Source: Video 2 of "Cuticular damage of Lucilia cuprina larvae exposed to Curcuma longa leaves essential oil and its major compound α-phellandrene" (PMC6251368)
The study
The authors test the essential oil of C. longa leaves and its major compound, α-phellandrene, as candidate insecticides against third-instar larvae (L3) of the Australian blowfly L. cuprina, from a colony founded with wild-caught flies. Groups of 20 larvae are put in glass vials on filter paper (12.56 cm2) impregnated with 0.2 mL of test solution in ethanol.

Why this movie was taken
It covers the α-phellandrene contact test; a companion video covers the whole oil. Larvae are seen whole under a stereomicroscope, with no stain or fluorescent marker, so colours are those of the larvae themselves. Four lettered panels: (a) control, ethanol only, 6 h after exposure; (b) control, 24 h; (c) 1.47 µL/cm2 α-phellandrene, 6 h; (d) same dose, 24 h. Each panel is a clip at its own time point; the movie does not run from 6 to 24 h. No clock or scale bar; frame interval not stated.

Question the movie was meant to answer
Do the appearance of the cuticle and the movement of the larvae differ between treated and control groups, and between the two times?

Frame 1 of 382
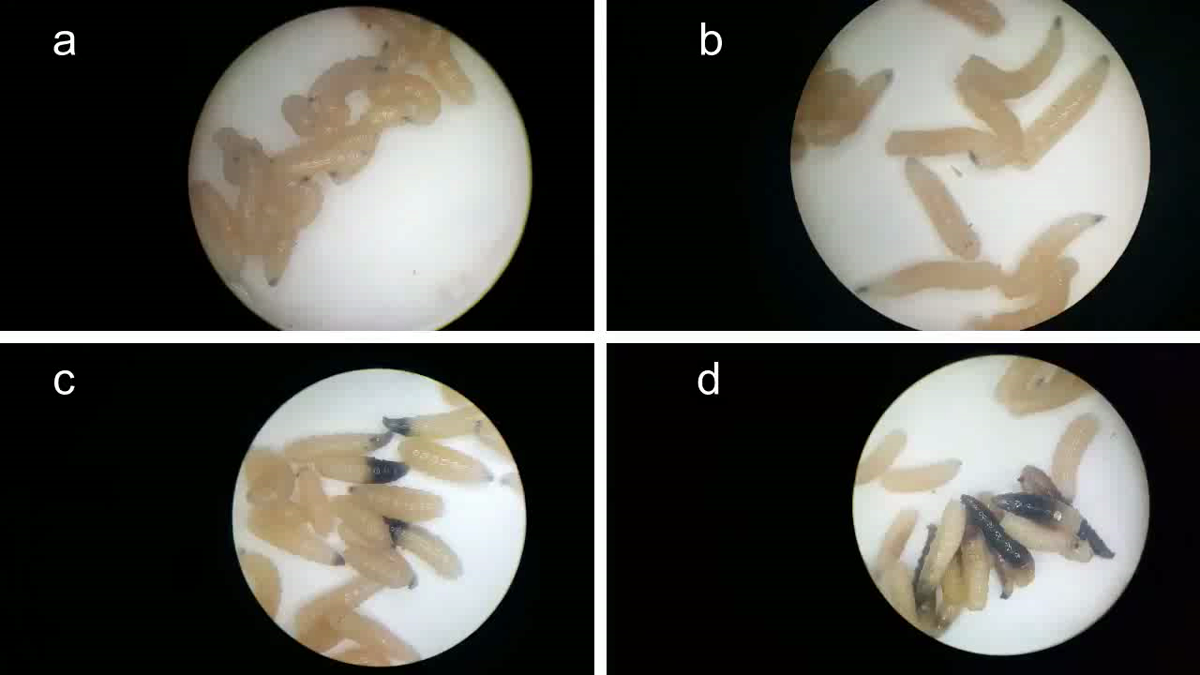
Each animal is a third-instar blowfly larva, a soft tube of flexible cuticle over epidermis and segmental muscle, kept taut by haemolymph. In fly larvae generally, muscle contraction against this fluid skeleton drives waves of crawling while the mouth hooks grip. The hooks are sclerotised, which explains the small dark point on the tapered head of untreated larvae; the blunt rear carries the spiracles. The experiment asks whether α-phellandrene, a small lipophilic monoterpene that could enter through cuticle or spiracles, damages this body wall and stops the neuromuscular system.

Control larvae have evenly pale cuticle at both times. At 6 h they are clumped and bent, and at 24 h several are stretched out with tapered heads, postures consistent with working muscle, though a single frame cannot show movement. Among treated larvae at 6 h, several have blackened at the tapered head end, well beyond the mouth hooks, while the blunt rear stays pale; many lie straight and plump. At 24 h some are dark along most of the body, one of them still pale only at the blunt rear, others are brown, and neighbours remain pale, so the response is uneven.

The blackening is probably melanin made by phenoloxidase, which other insects deploy at injuries (PMC4006879), but death-related browning or abnormal tanning could look similar. Separate clips cannot show that darkening spread within any one larva.

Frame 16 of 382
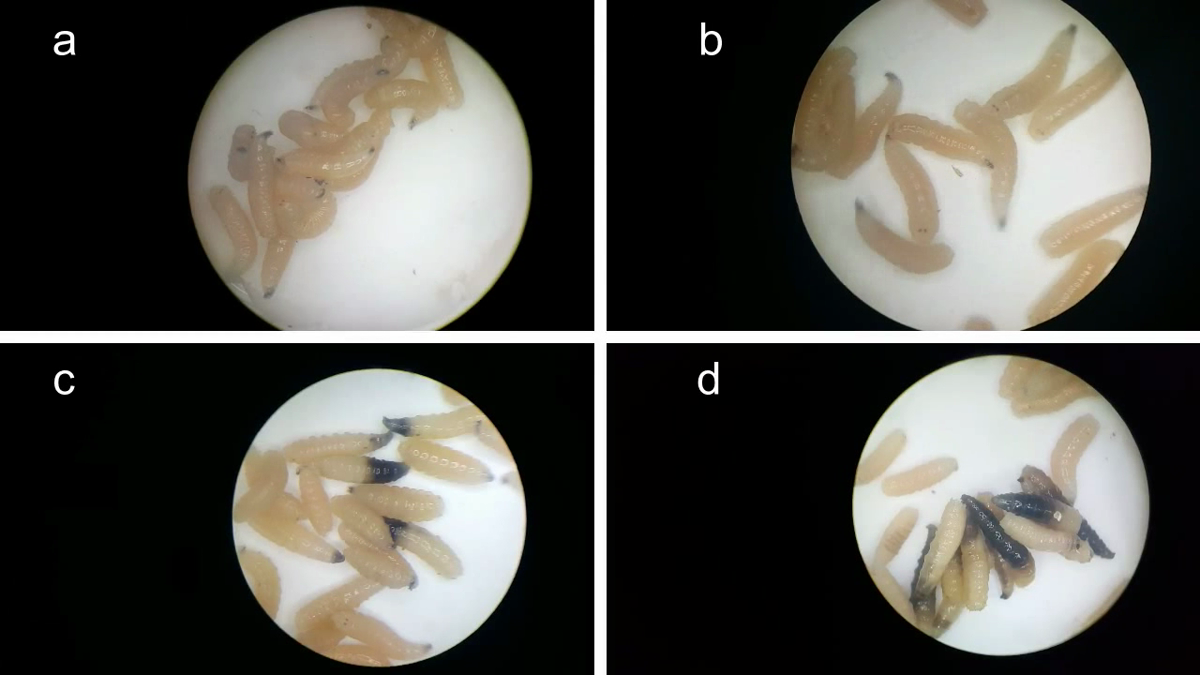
Control larvae are driving their bodies with working segmental muscle, which confirms what their postures suggested. At 24 h one larva sweeps its tapered head down, curls it into a hook and straightens again, while another shortens and then arches. Neighbours slide to new positions. Such bending needs one side of the body wall to contract while the pressurised haemolymph keeps the body stiff, so nerve, muscle and an intact cuticle must all be functioning. At 6 h the controls also shift and bend within their clump.

Treated larvae move far less. The blackened animals at both times keep the same pose, so loss of movement accompanies the darkening, though this short interval cannot separate paralysis from death. At 6 h a few pale treated larvae still change shape, one extending its head, so some neuromuscular activity survives. At 24 h a pale larva beside the dark group draws in its tapered head and ends rounder, and others turn within the group above, so muscle still works there too. α-Phellandrene may be acting on nerve or muscle, or injuring tissue more generally; darkening does not visibly spread here.

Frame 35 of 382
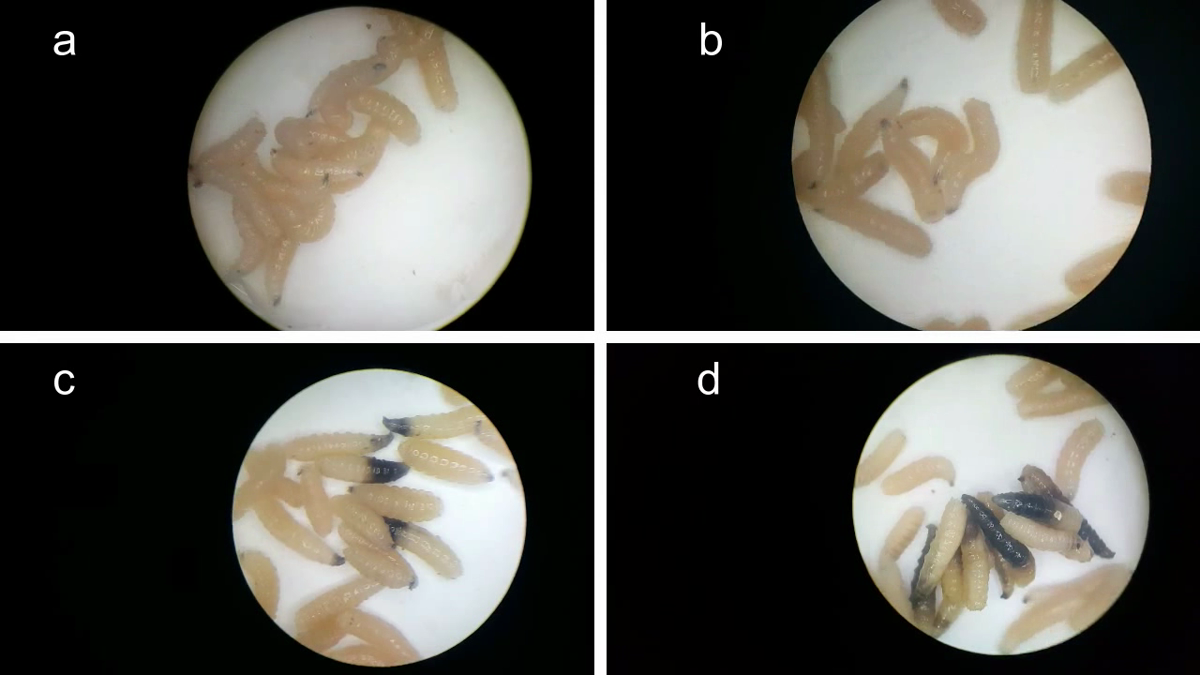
Control larvae are now crawling as well as bending. At 24 h, one larva curls its head into a hook, then reaches it toward a neighbour's rear, while another straightens from a bend and pushes into the group beside it. This needs contraction coordinated along and across the segments, probably guided by touch, since blowfly larvae generally aggregate. At 6 h the controls also reshuffle within their clump, some heads turning outward.

At 24 h after treatment, one pale larva extends and curves its head, and another advances into view near the dark group, so some animals still have working nerve and muscle.

The blackened larvae stay fixed at both times, and so do several plump, pale larvae lying among them. Immobility therefore does not require visible blackening, which fits α-phellandrene impairing nerve or muscle separately from, or before, pigment formation. Uneven contact or dose per larva could explain the mix. No larva visibly darkens here.

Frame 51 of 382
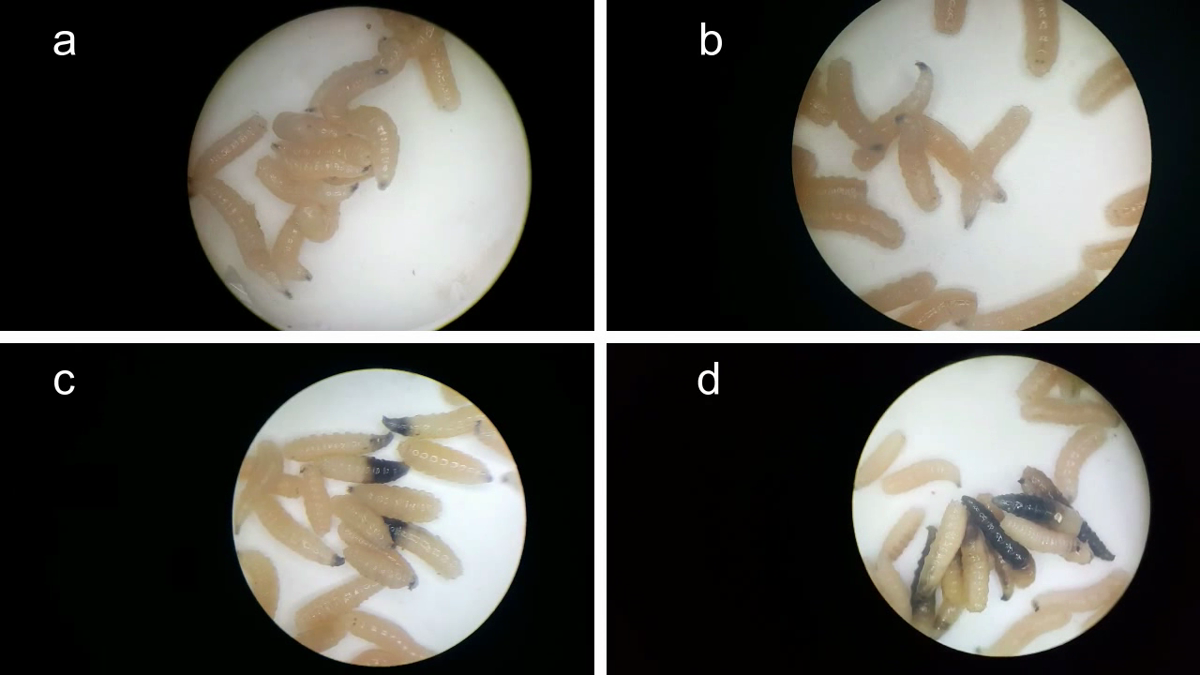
Control larvae are probing with their front segments while the rear stays almost in place. At 24 h, one larva unbends, pushes its head past a neighbour, swings it sideways, then extends it again; a second stretches its head out thin and hooks it over. Stretching probably comes from segments narrowing and forcing haemolymph forward, and swinging from muscle shortening on one side. Switching between the two so quickly implies intact motor circuits and sensory feedback, as in the head-sweeping search of other fly larvae. At 6 h, a control larva swings its head down around the clump and others separate from it.

Treated larvae make only small movements. At 24 h, a few pale animals at the edges of the group shift or stretch, while blackened larvae and the pale ones wedged among them hold their poses. At 6 h, nearly all stay fixed, apart from slight shifts among pale larvae. Existing dark areas keep their extent, so pigment formation is either finished or too slow to see here.

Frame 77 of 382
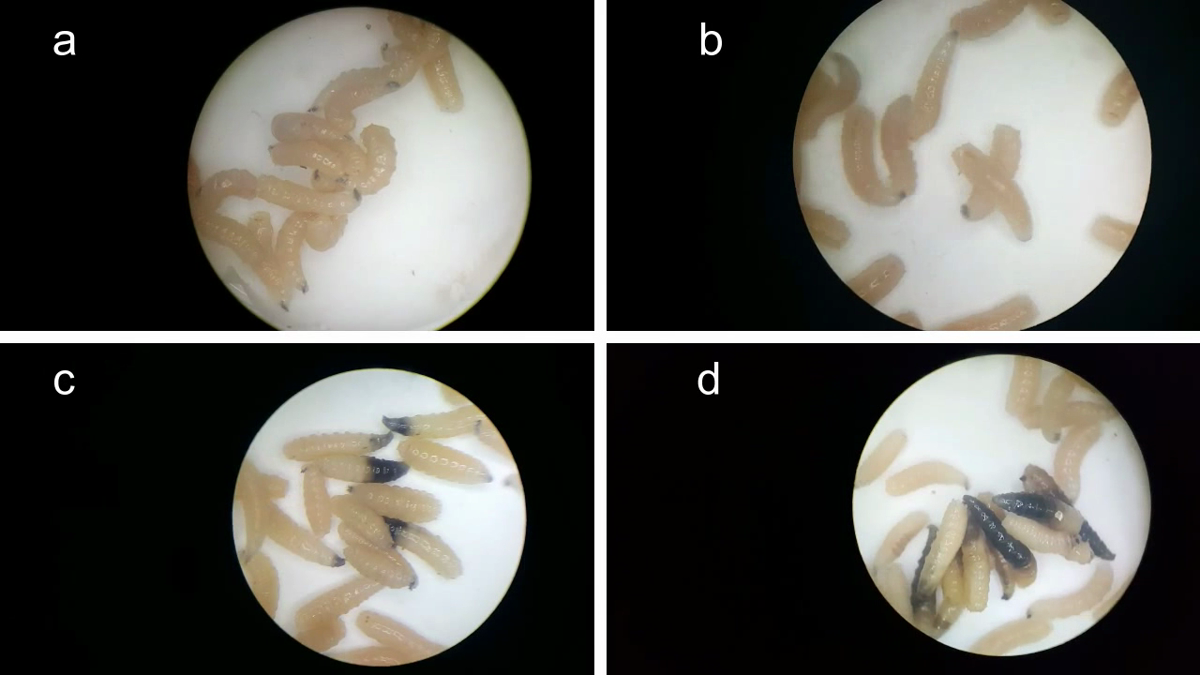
Control larvae at 24 h are repeating cycles of reaching and retracting. Two larvae lying across each other extend their tapered heads, curl them under, stretch out again and end shortened with heads tucked, while their rears stay nearly in place. Repeated reversal implies that motor circuits can both drive and release contraction, probably alternating between sides and along the segments. Their group also breaks up as neighbours crawl off and regroup beside them. At 6 h, a control larva pushes across into the clump and another curls more tightly.

After treatment, the movers are again pale larvae around the margins: at 24 h those near the edge of the group rearrange and a head emerges between them, while at 6 h only a few shift or straighten. Blackened larvae and the pale ones packed among them stay still. The survivors may have received less α-phellandrene, or crawled clear while paralysed larvae stayed put. Dark areas do not visibly spread.

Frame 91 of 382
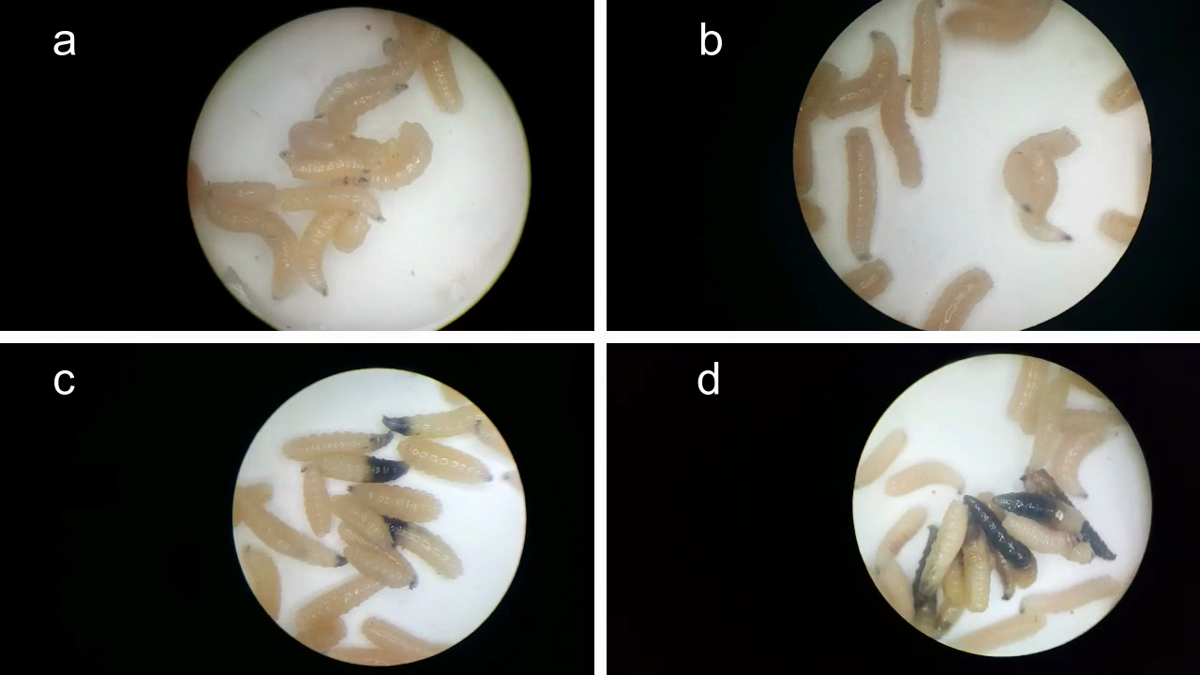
Control larvae at 24 h are turning bends into forward reach. One whose front is folded into a hook against its neighbour's rear unbends, lengthens into a straight, tapered tube, then shortens slightly, ending apart from its neighbours. Muscle on the bent side must relax as contraction narrows the segments and haemolymph pressure pushes the head out. In the crossed pair, one larva tucks its head and swings it across its partner, whose front segments thin, turn paler and hook sideways; the pallor probably reflects stretching of pliable cuticle. At 6 h, controls loosen their clump and two heads swing apart.

At 24 h after treatment, a curved pale larva beside the dark group straightens, and others near the margin slide over one another, so their motor control persists. At 6 h, only pale larvae at the edge shift. Blackened larvae and several pale neighbours stay still, with no visible spread of pigment. Stillness alone cannot distinguish rigid paralysis from flaccid paralysis or death.

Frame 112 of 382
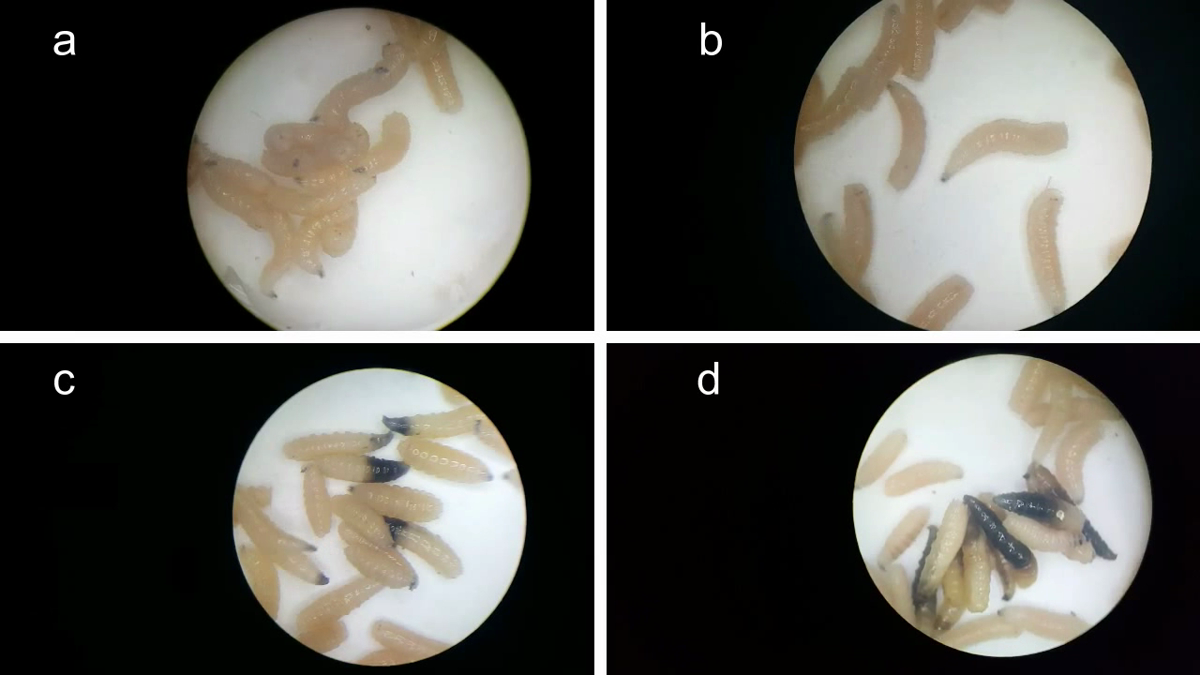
Control larvae at 24 h are switching from probing in place to crawling. In the crossed pair, one larva stretches its tapered head away, then pulls its rear clear of its partner and curves as it leaves. Moving the whole body means the rear must release and follow the anchored front, probably by a contraction wave passing from tail to head, as in other fly larvae. The partner extends its head, hooks it under briefly and reaches out again, so probing continues beside crawling. A nearby larva reaches into the neighbouring group and then bends. At 6 h, controls draw back into a tighter clump, reversing their earlier loosening.

After treatment, a pale larva near the dark group at 24 h crawls toward the margin, and others there shift or straighten. At 6 h, larvae at one edge rearrange, including one with a small dark tip. Extensively blackened larvae and their pale neighbours remain still, without visible pigment spread.

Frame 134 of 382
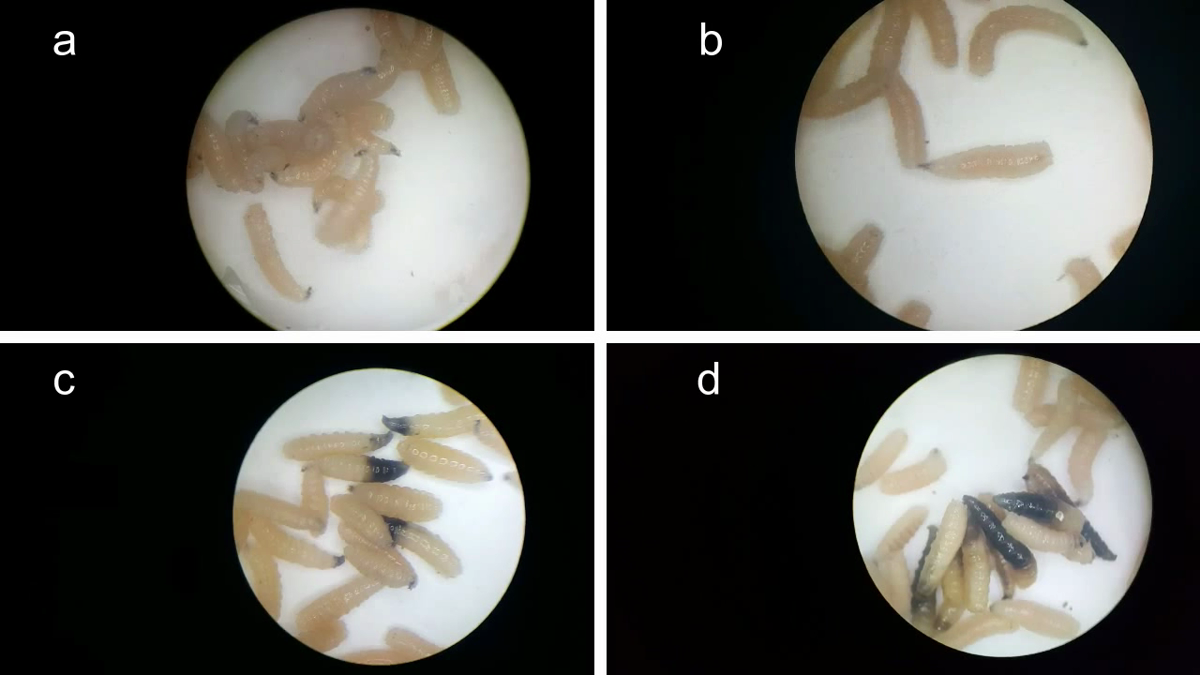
Control larvae at 24 h are alternating reach with recoil. The central larva extends until its head meets its neighbour's rear, pulls back into an arch, curls its head under, then lengthens and touches the same rear again. The neighbour unbends but hardly advances. Renewed reaching after contact suggests that sensory input from the head is resetting motor output, though spontaneous search could look the same. Another larva crawls off until little but its rear remains in view, as an arching newcomer extends its head. At 6 h, one control stretches out from the clump and then frees its rear, so clumped animals can still leave.

After treatment, pale marginal larvae keep working nerve and muscle: at 6 h one pushes inward beside a neighbour and the one with the small dark tip shifts forward; at 24 h larvae at the edges bend, reach and turn. A brown larva at the edge of the dark group shifts slightly where pale larvae touch it, without bending, so it may only be pushed. Extensively blackened animals and nearby pale ones remain still, with no visible pigment spread.

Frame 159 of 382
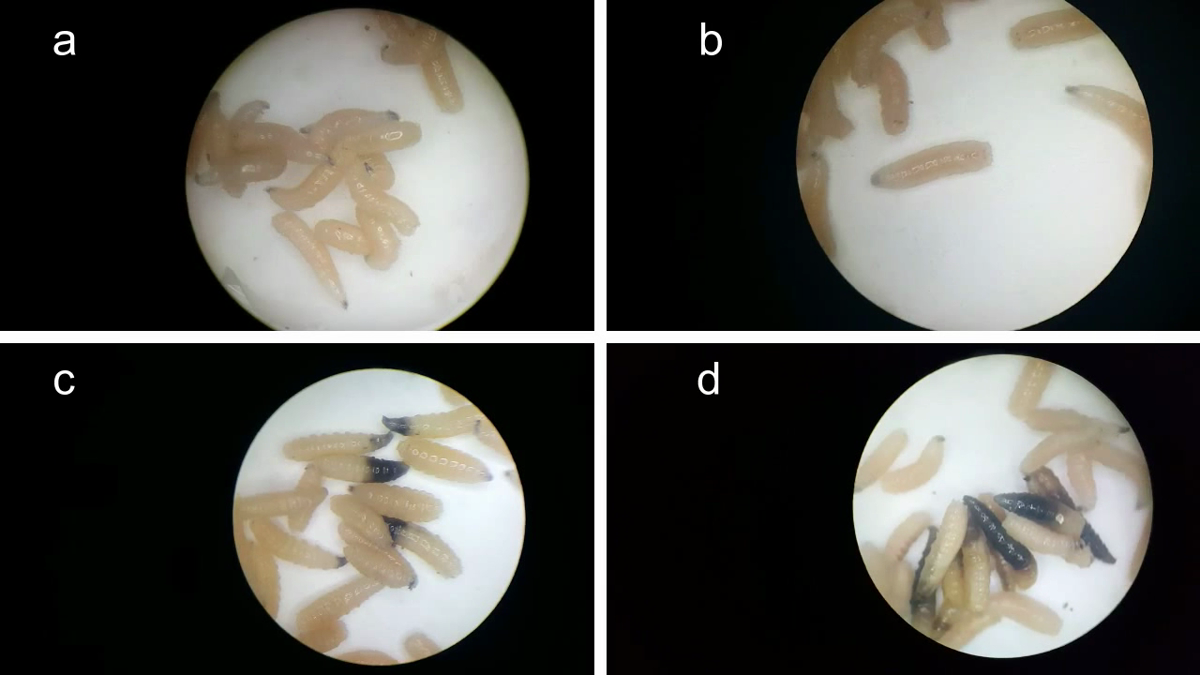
Control larvae at 24 h are turning a blocked reach into a detour. The central larva hooks its head against its neighbour's rear, arches past that side, tucks its head, then straightens and brings its whole body forward, lengthening and shortening again as the neighbour pulls away. In Drosophila larvae, a head sweep sets a new heading before crawling waves resume (PMC3156121); this sequence fits that, and strengthens the idea that touch redirects motor output, though the neighbour's withdrawal also opened the path. At 6 h, the larva freed earlier shortens, bends and stretches its head out again beside the clump, whose lower members uncurl and separate.

After treatment, pale larvae still coordinate movement. At 6 h one lays its front across the small pale larva beside it and repeatedly extends and curls its head toward the immobile ones. At 24 h one in the upper group extends outward and another curls its head over a brown larva at the edge of the dark group. The brown larva rocks by about a fifth of a body length and settles back without bending, so it is probably being pushed; active movement cannot be excluded. Its blackened neighbour shifts only slightly and the rest of the dark group stays put, with no visible pigment spread. Mobility still differs sharply between individuals sharing the same dose per area.

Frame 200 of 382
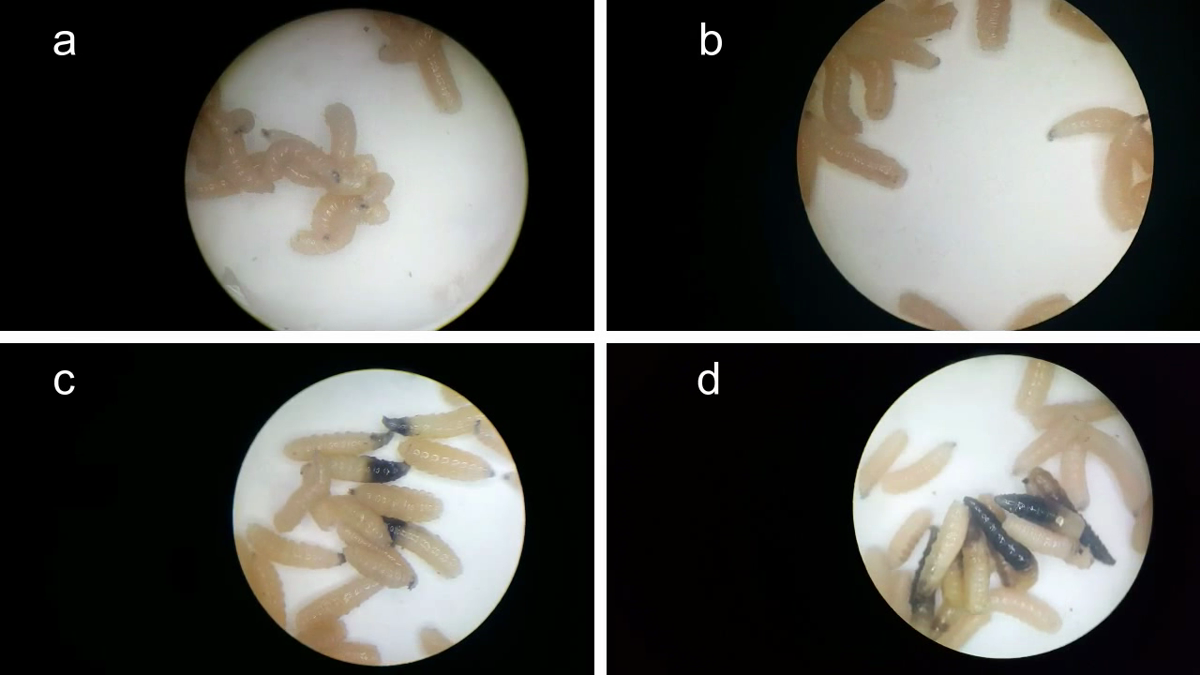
Control larvae are gathering into contact again. At 24 h the central larva crawls head-first to a neighbour, their heads meet, and it then works its front into the group beside that neighbour until mainly its blunt rear projects. Staying after contact, rather than detouring as before, suggests that touch can end a crawl as well as redirect it; blowfly larvae are known to aggregate, and Lucilia sericata larvae prefer surfaces already marked by other larvae (PMC5809460), though a search for shelter could also contribute. Across the field, another larva reaches in with its head hooked under, then unbends it. At 6 h the larva that had stretched out shortens, curls and is drawn back into the clump, which tightens.

After treatment at 6 h, the pale larva that had been reaching over its neighbour carries its head onto a half-blackened larva, folds sharply and swings its rear inward, so the probing has become whole-body movement and its motor circuits still work. At 24 h a curved pale larva straightens and upper neighbours rearrange, rocking the brown larva beside them again. Extensively blackened larvae do not respond visibly to this contact, and their pigment does not spread.

